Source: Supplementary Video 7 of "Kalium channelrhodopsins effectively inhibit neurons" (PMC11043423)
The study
The authors compare light-gated ion channels, potassium-conducting (KCRs) and chloride-conducting (ACRs), as tools for controlling neurons in Drosophila, C. elegans and zebrafish, using behaviour and nerve recordings.

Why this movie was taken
It is an example from the C. elegans locomotion test. One worm expressing the chloride channel ACR1 (YFP-tagged) in all neurons (snt-1 promoter), kept on 2 mM all-trans-retinal (the cofactor the channel needs), is alone in a 5 × 5 mm arena cut in acrylic on agar medium. It is filmed in infrared at 30 frames per second: 10 s infrared only, 10 s with added green light (530 nm, 75 µW/mm²), then 40 s infrared only. The camera has an 850 nm long-pass filter, so the green light may not be visible. The coloured dots are ten DeepLabCut key points along the body, drawn by software, not fluorescence; which colour is the head is not stated. No clock or scale bar is printed; playback rate may differ from capture rate.

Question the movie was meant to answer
How does the worm move before, during and after green light, and does its movement differ between these periods?

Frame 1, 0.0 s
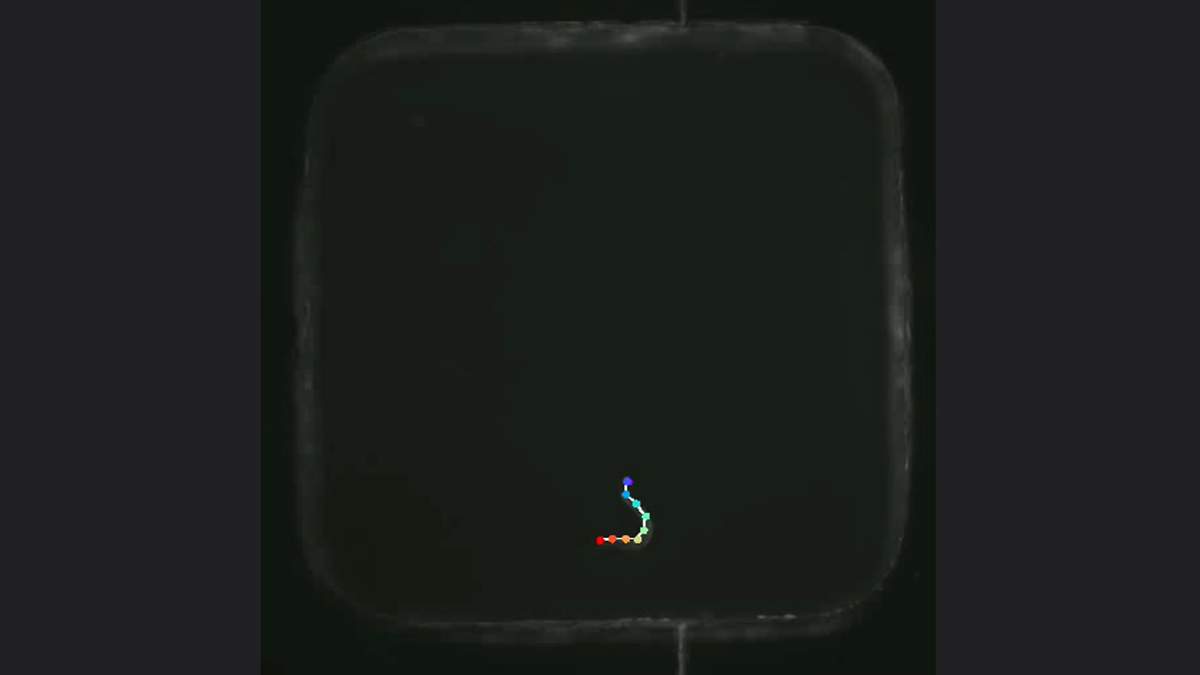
The worm is a freely crawling *C. elegans*, about 1 mm long judged against the 5 mm arena, so probably an adult. It crawls by passing bends along its body. Cholinergic motor neurons contract the muscle on one side while driving GABAergic neurons that relax the opposite side, and stretch feedback between neighbouring segments helps the wave travel. Premotor interneurons select forward or backward movement.

In this animal all neurons carry ACR1, while the muscles should lack it. With retinal bound, green light should open the channel and let chloride cross the neuronal membrane, pulling it toward the chloride reversal potential. Where internal chloride is low, this would hyperpolarise or shunt the neuron and cut transmitter release; where it is high, as may occur in some axon terminals, it could instead excite. The test is whether the motor circuit stops, and whether it recovers once the channels close.

If playback starts with the recording, this is the infrared-only baseline, with the channels expected to be shut. The body holds one deep mid-body bend and a shallower opposite bend toward one end, a posture that fits an undulatory wave and muscles under patterned neural drive. A single frame cannot show whether the worm is moving, in which direction, or which end is the head.

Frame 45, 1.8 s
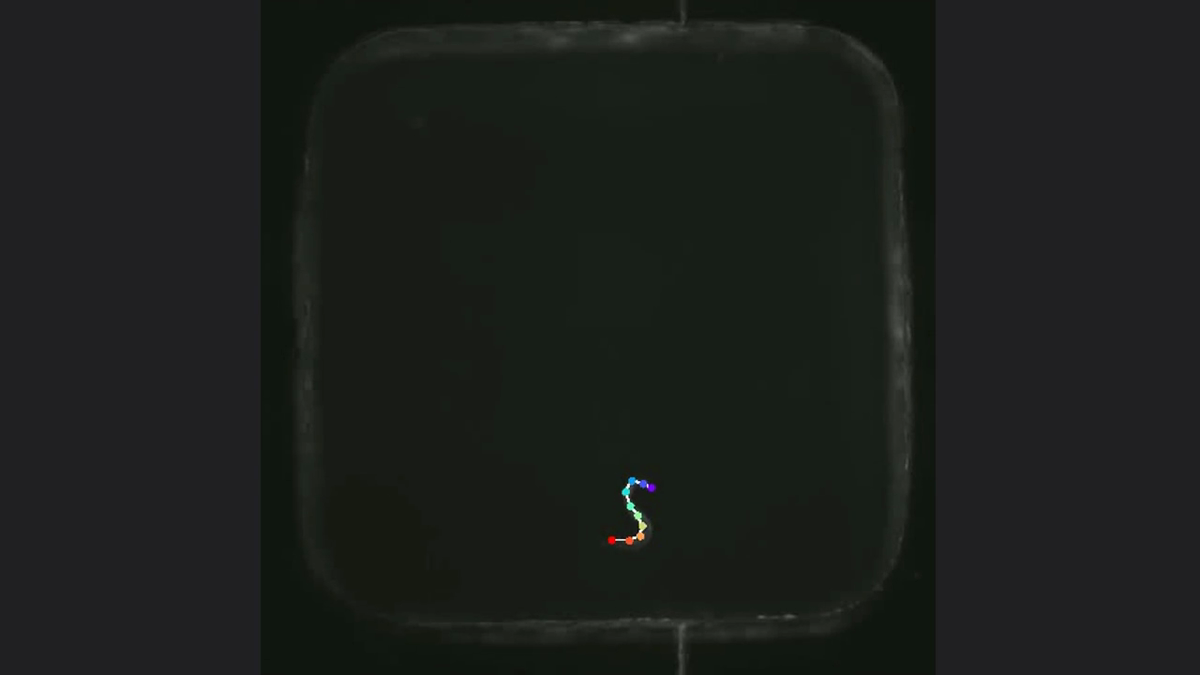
The worm is crawling, so its motor circuit is generating a travelling wave in what should still be the infrared-only baseline. It advances toward the end that carried the shallower bend: that end pushes out and curls into a deeper hook, while the other end is drawn along behind. The deep bend stays nearly fixed on the agar as the body slides through it, so relative to the body it shifts toward the trailing end. A wave running opposite to travel is how *C. elegans* gains thrust, with little sideways slip on agar.

The leading end is probably the head, with B-type cholinergic motor neurons driving forward movement and the new hook started by head motor neurons. A reversal driven by A-type neurons would look similar with the tail leading. The trailing end covers only about 0.1 mm, so crawling is modest if playback is real time. Steady wave propagation argues against strong ACR1 silencing at this point.

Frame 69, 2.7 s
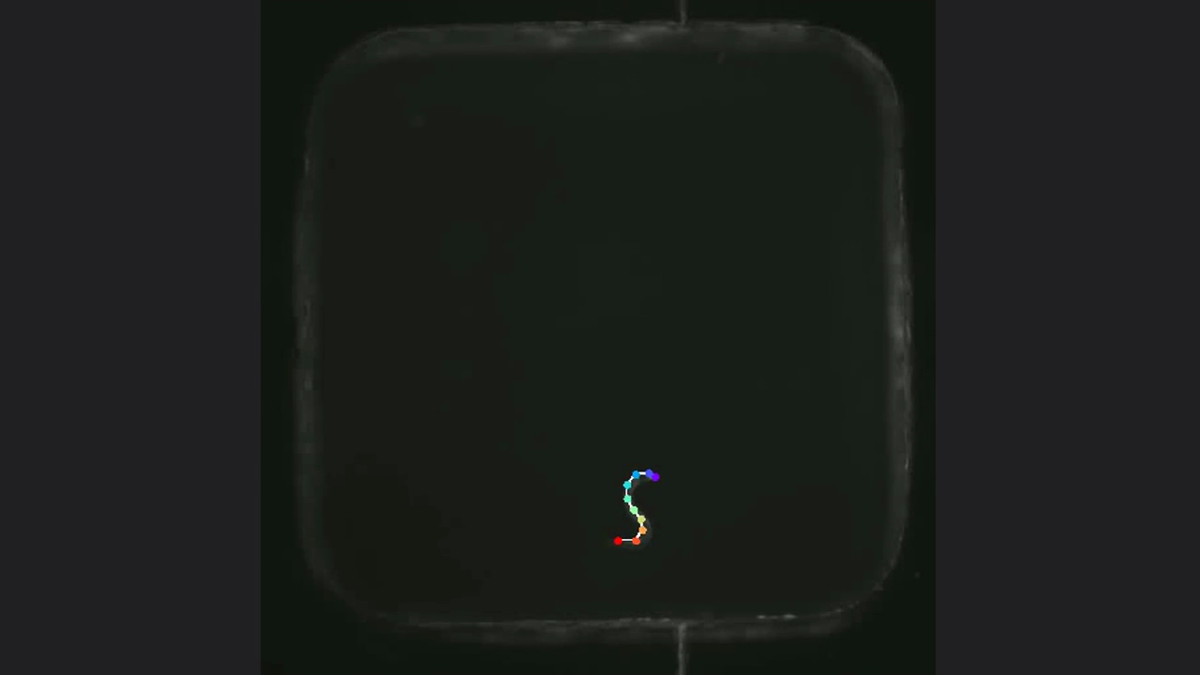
The worm keeps crawling slowly in the same direction, so its motor circuit is still propagating the wave with no sign of silencing. The trailing end is drawn in by only about 0.05 mm, much the same pace as before and slow for *C. elegans* on agar, if playback is real time. The deep rear bend stays almost in place while the body slips through it and now sits closer to the trailing end, as expected of a wave passing backward.

The leading tip partly unhooks and points outward by about 2.2 s, then hardly advances and dips slightly again by the end, while the bend behind it moves forward. This probably reflects head motor neurons adjusting the balance between opposing neck muscles as they steer. It modestly supports this end being the head, though crowding of the key points there makes the small tip movements uncertain.

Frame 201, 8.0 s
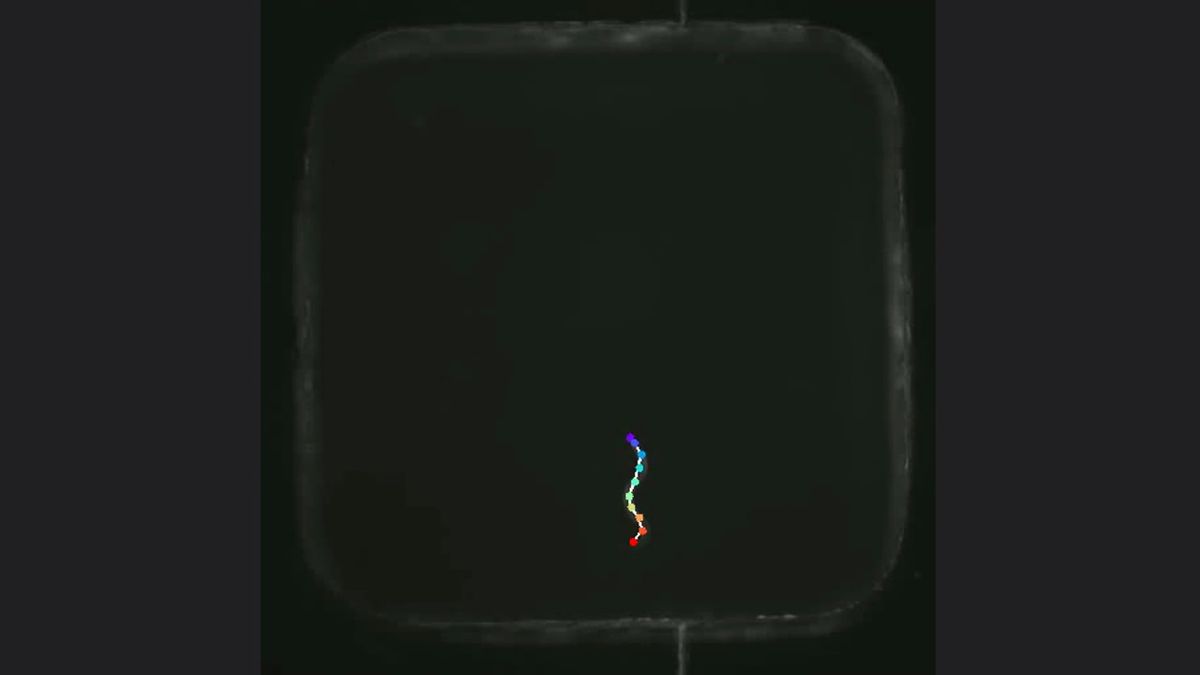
The motor circuit nearly pauses, then restarts a forward-type wave. Until about 4.5 s the worm holds its bent posture while the trailing end and rear bend stay almost still, and only the leading tip makes small swings. From 5.4 s the leading third unbends and sweeps across, and by 8.0 s its tip has curled to the opposite side, starting a new bend. The older bend behind it stays nearly fixed on the agar while the body slides through, so it now lies nearer mid-body. The trailing end is drawn in by roughly 0.1 mm, mostly after 6.2 s.

The front-to-back order strengthens the view that the leading end is the head: head motor neurons probably reverse the dorsal–ventral balance, and B-type neurons with stretch feedback pass the bend rearward. If playback is real time, this is still baseline, so a brief pause with posture held occurs without green light and would not by itself demonstrate ACR1 silencing.

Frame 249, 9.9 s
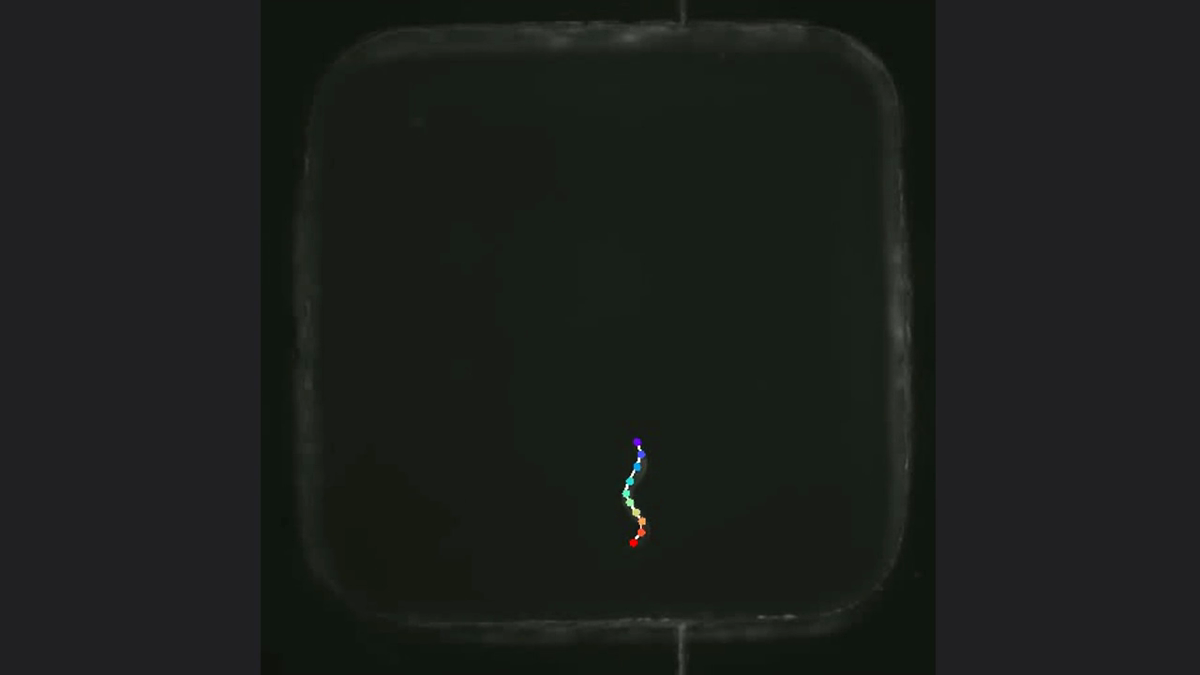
The worm pauses again as the nominal baseline ends: its motor circuit sends no visible wave along the body, and only the head still moves. From 8.0 s the trailing end shifts less than 0.01 mm, and both main bends keep their shape and place on the agar. The leading tip partly uncurls by about 0.04 mm in the first half second, then makes another small swing and ends drawn back by a similar amount after 9.0 s. The key points slip along the body near 9.1 s while its outline stays the same, so that shift is tracking error and not crawling.

Head motor neurons are probably still making weak adjustments between opposing neck muscles, while the B-type neurons pass no new bend rearward. Such intermittent stillness could be a normal low-activity state; a small channel leak is possible but cannot be tested without a control animal. The worm has therefore nearly stopped about 2 s before the light is due, so a stop seen under light would be weak evidence of silencing by itself.

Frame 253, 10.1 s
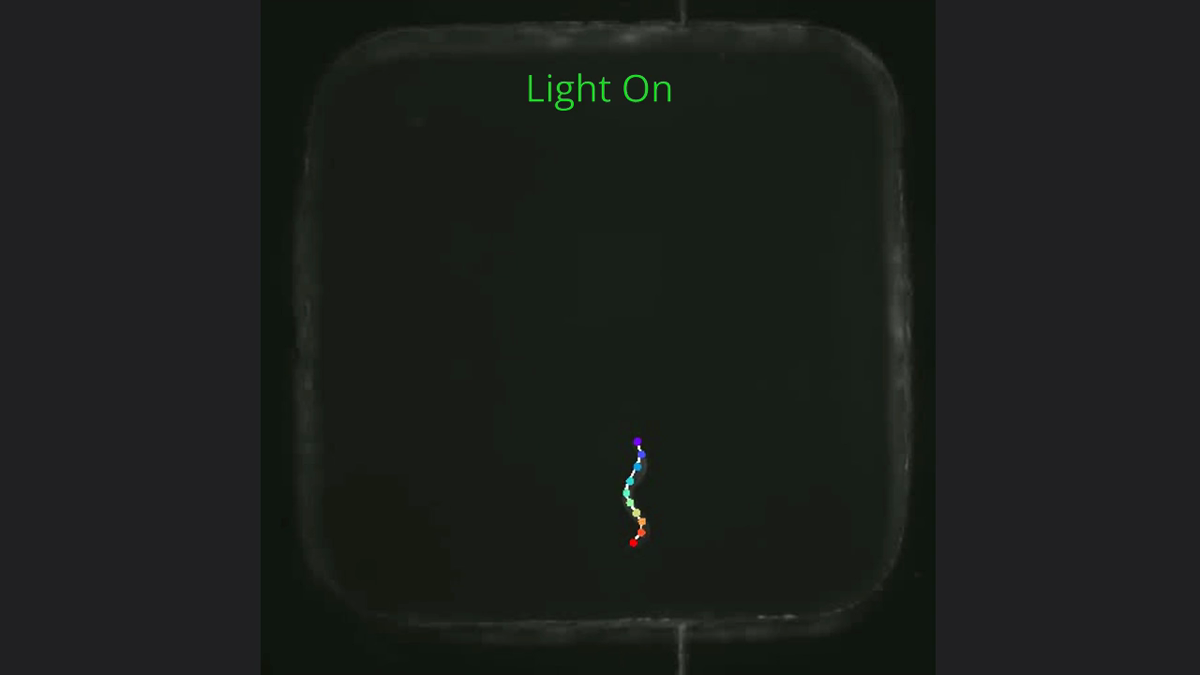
Green light has just begun, so this is the first moment at which retinal-bound ACR1 should be conducting chloride throughout the nervous system, but the worm's movement has not yet visibly changed. The "Light On" label appears at about 10.0 s, matching the protocol. This supports real-time playback and means the slow, intermittent crawling seen earlier was the infrared-only baseline.

Both main bends and both ends keep their positions, within tracking jitter. In other preparations, channels of this class open within milliseconds, so the neurons' membrane conductance has probably already risen. Muscle tension should take longer to follow, because transmitter already released must clear and the muscle must relax. There is no abrupt whole-body contraction, as strong, synchronous excitation of the motor neurons might cause, but about 0.1 s is too short to rule it out. The worm was already nearly still, so its held posture cannot yet be read as silencing.

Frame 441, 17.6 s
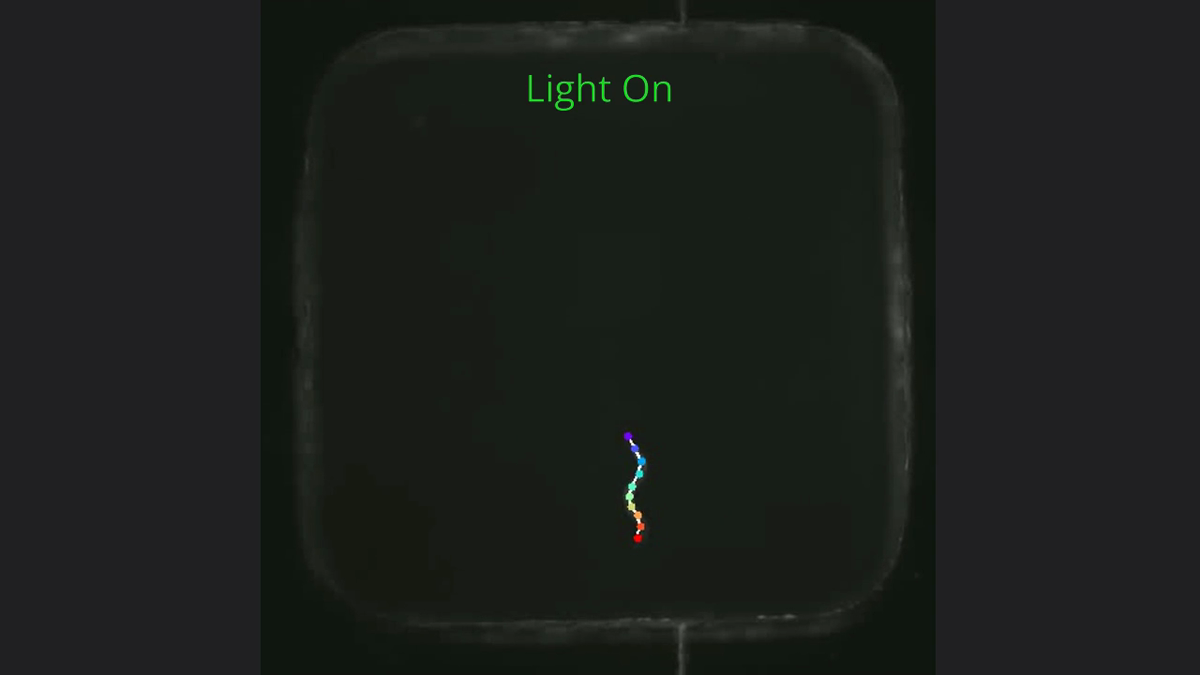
Under green light the worm is almost still, but its motor circuit is probably not wholly silent: a small forward-type shift of the bends passes slowly along the body. Little changes until about 11.3 s. The leading tip then eases to one side and the trailing tip swings and is drawn in, mostly by 15.1 s, after which only slight motion remains. The bends shift along the body toward the trailing end. The trailing end covers only about 0.06 mm in 7.5 s, roughly a quarter of its baseline average pace, yet no slower than in the last 2 s before light. The light has prolonged a pause that had already begun, or coincides with it.

This fits ACR1 chloride conductance shunting neurons while some B-type drive remains, but spontaneous low activity would look similar. The key-point body length stays near 0.95 mm, within about 2%, and the bends persist. In an earlier study, worms with GtACR1 in all neurons lengthened by about 5% in light as their muscles relaxed (PMC6536681). The lack of clear lengthening or straightening here argues against full muscle relaxation, and the lack of shortening against strong sustained excitation of motor neurons.

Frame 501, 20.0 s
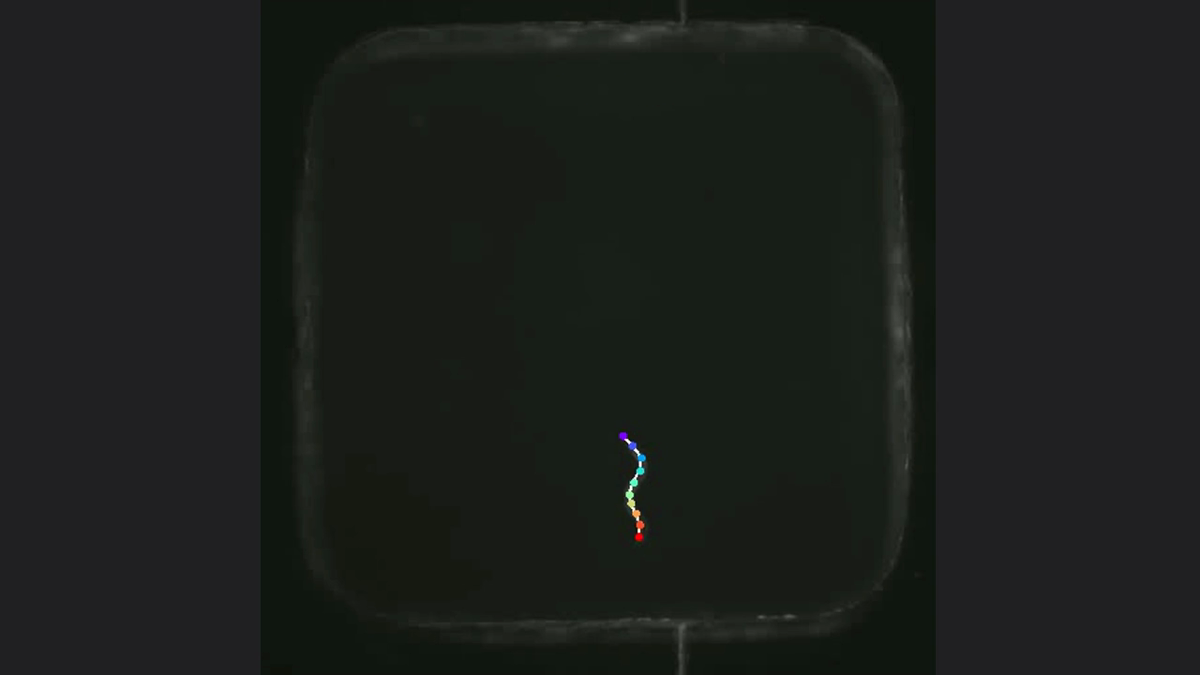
The worm comes close to a complete stop by the end of the green-light period. The body slides only about 0.01–0.02 mm toward the leading end, barely above tracking jitter, along bends that stay fixed on the agar. The leading tip drifts gradually to one side by about 0.04 mm, with a slightly larger step in the last 0.4 s, deepening the bend just behind it. The small hook at the trailing end straightens a little.

Head motor neurons may still deliver some graded drive, with little or none reaching the body through B-type neurons. Slow settling of muscle tension in the neck and tail could produce the same drift. The body remains bent instead of limp, so the neurons may be only partly shunted, or the muscles and body wall may hold the shape without them.

The "Light On" label is gone at 20.0 s, as the protocol predicts. The tip's drift began under light, so it is not evidence of release from silencing. Whether crawling recovers must be judged from what follows, as channel closure and restored transmission may take longer.

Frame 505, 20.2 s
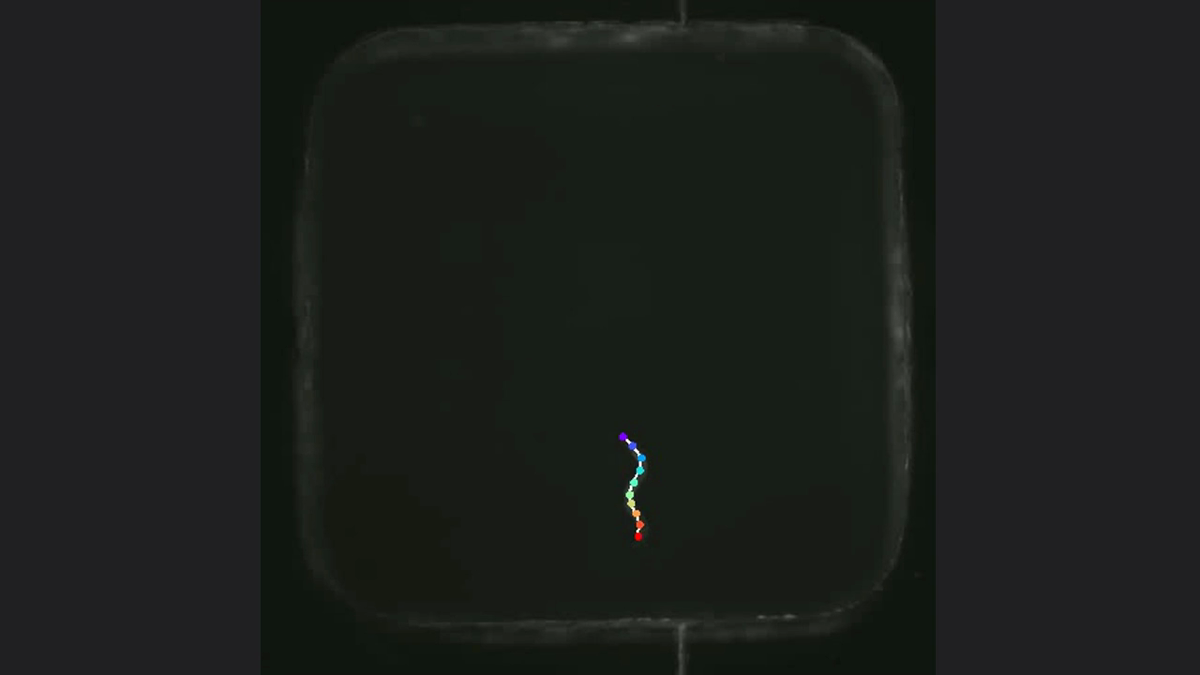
The worm has not visibly changed its movement about 0.2 s after the green light ended: its bends and both ends stay put to within tracking jitter (about 0.01 mm), so there is neither a restart of crawling nor a rebound twitch.

ACR1 should be closing now. In other preparations, GtACR1-type channels close over tens to hundreds of milliseconds, so some chloride conductance may remain. Even once it has gone, premotor and motor neurons must return to their working potentials, resume transmitter release and rebuild alternating muscle tension before a wave can move the body. At the pace seen under light, the worm would slide less than 0.01 mm in this time, too little to detect.

The stillness therefore cannot separate lingering inhibition from the spontaneous low activity of the baseline. The lack of an abrupt jerk gives no sign of a strong synchronous rebound in the motor neurons so far.

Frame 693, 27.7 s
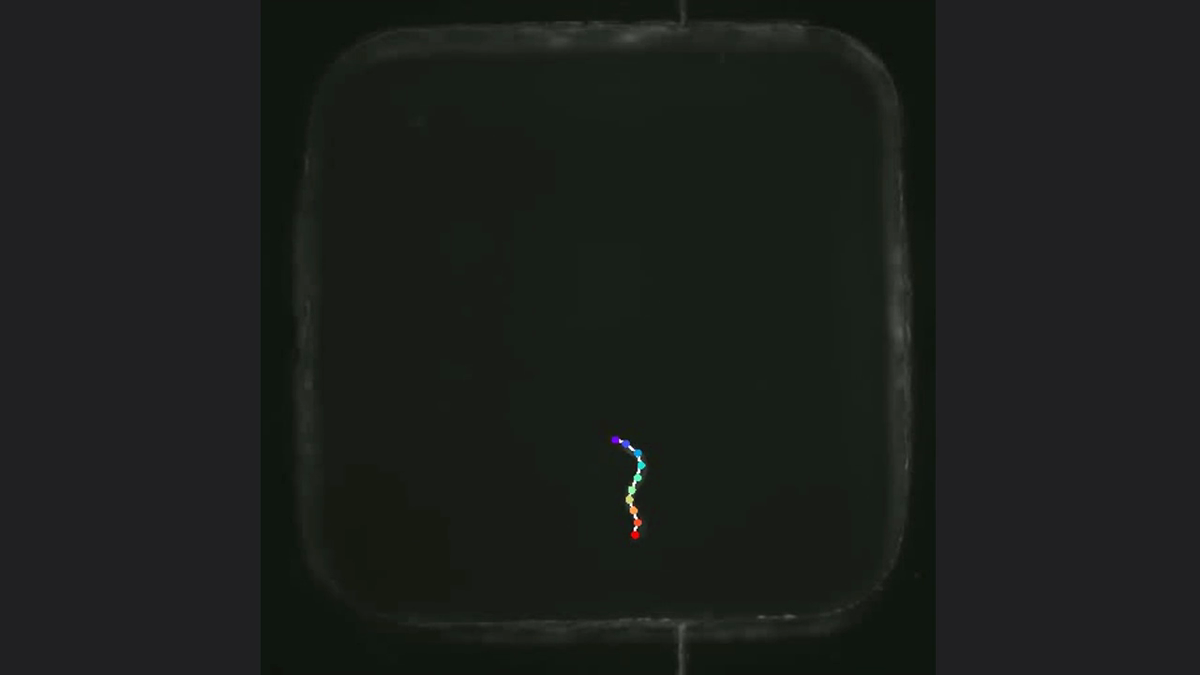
The worm has not resumed crawling in the nearly 8 s since the green light ended, though it is not quite motionless. The body creeps about 0.03 mm toward the leading end, sliding through bends that stay nearly fixed on the agar. That is no faster than under light and far below the baseline average. The leading tip keeps drifting to the same side by about 0.07 mm, deepening the front bend, but never swings back to start a new one; its smaller wobbles are near tracking jitter.

The head motor neurons are probably holding a lasting bias instead of oscillating, while weak B-type drive moves the body along. In an earlier study, worms carrying GtACR1 in all neurons resumed normal crawling within 1 s of light-off (PMC6536681), so open channels alone are unlikely to explain this delay. Chloride loaded into the neurons during a long, bright exposure, or a slow return of network activity, might. Spontaneous quiescence remains possible, although this lull outlasts the roughly 2 s baseline pauses.

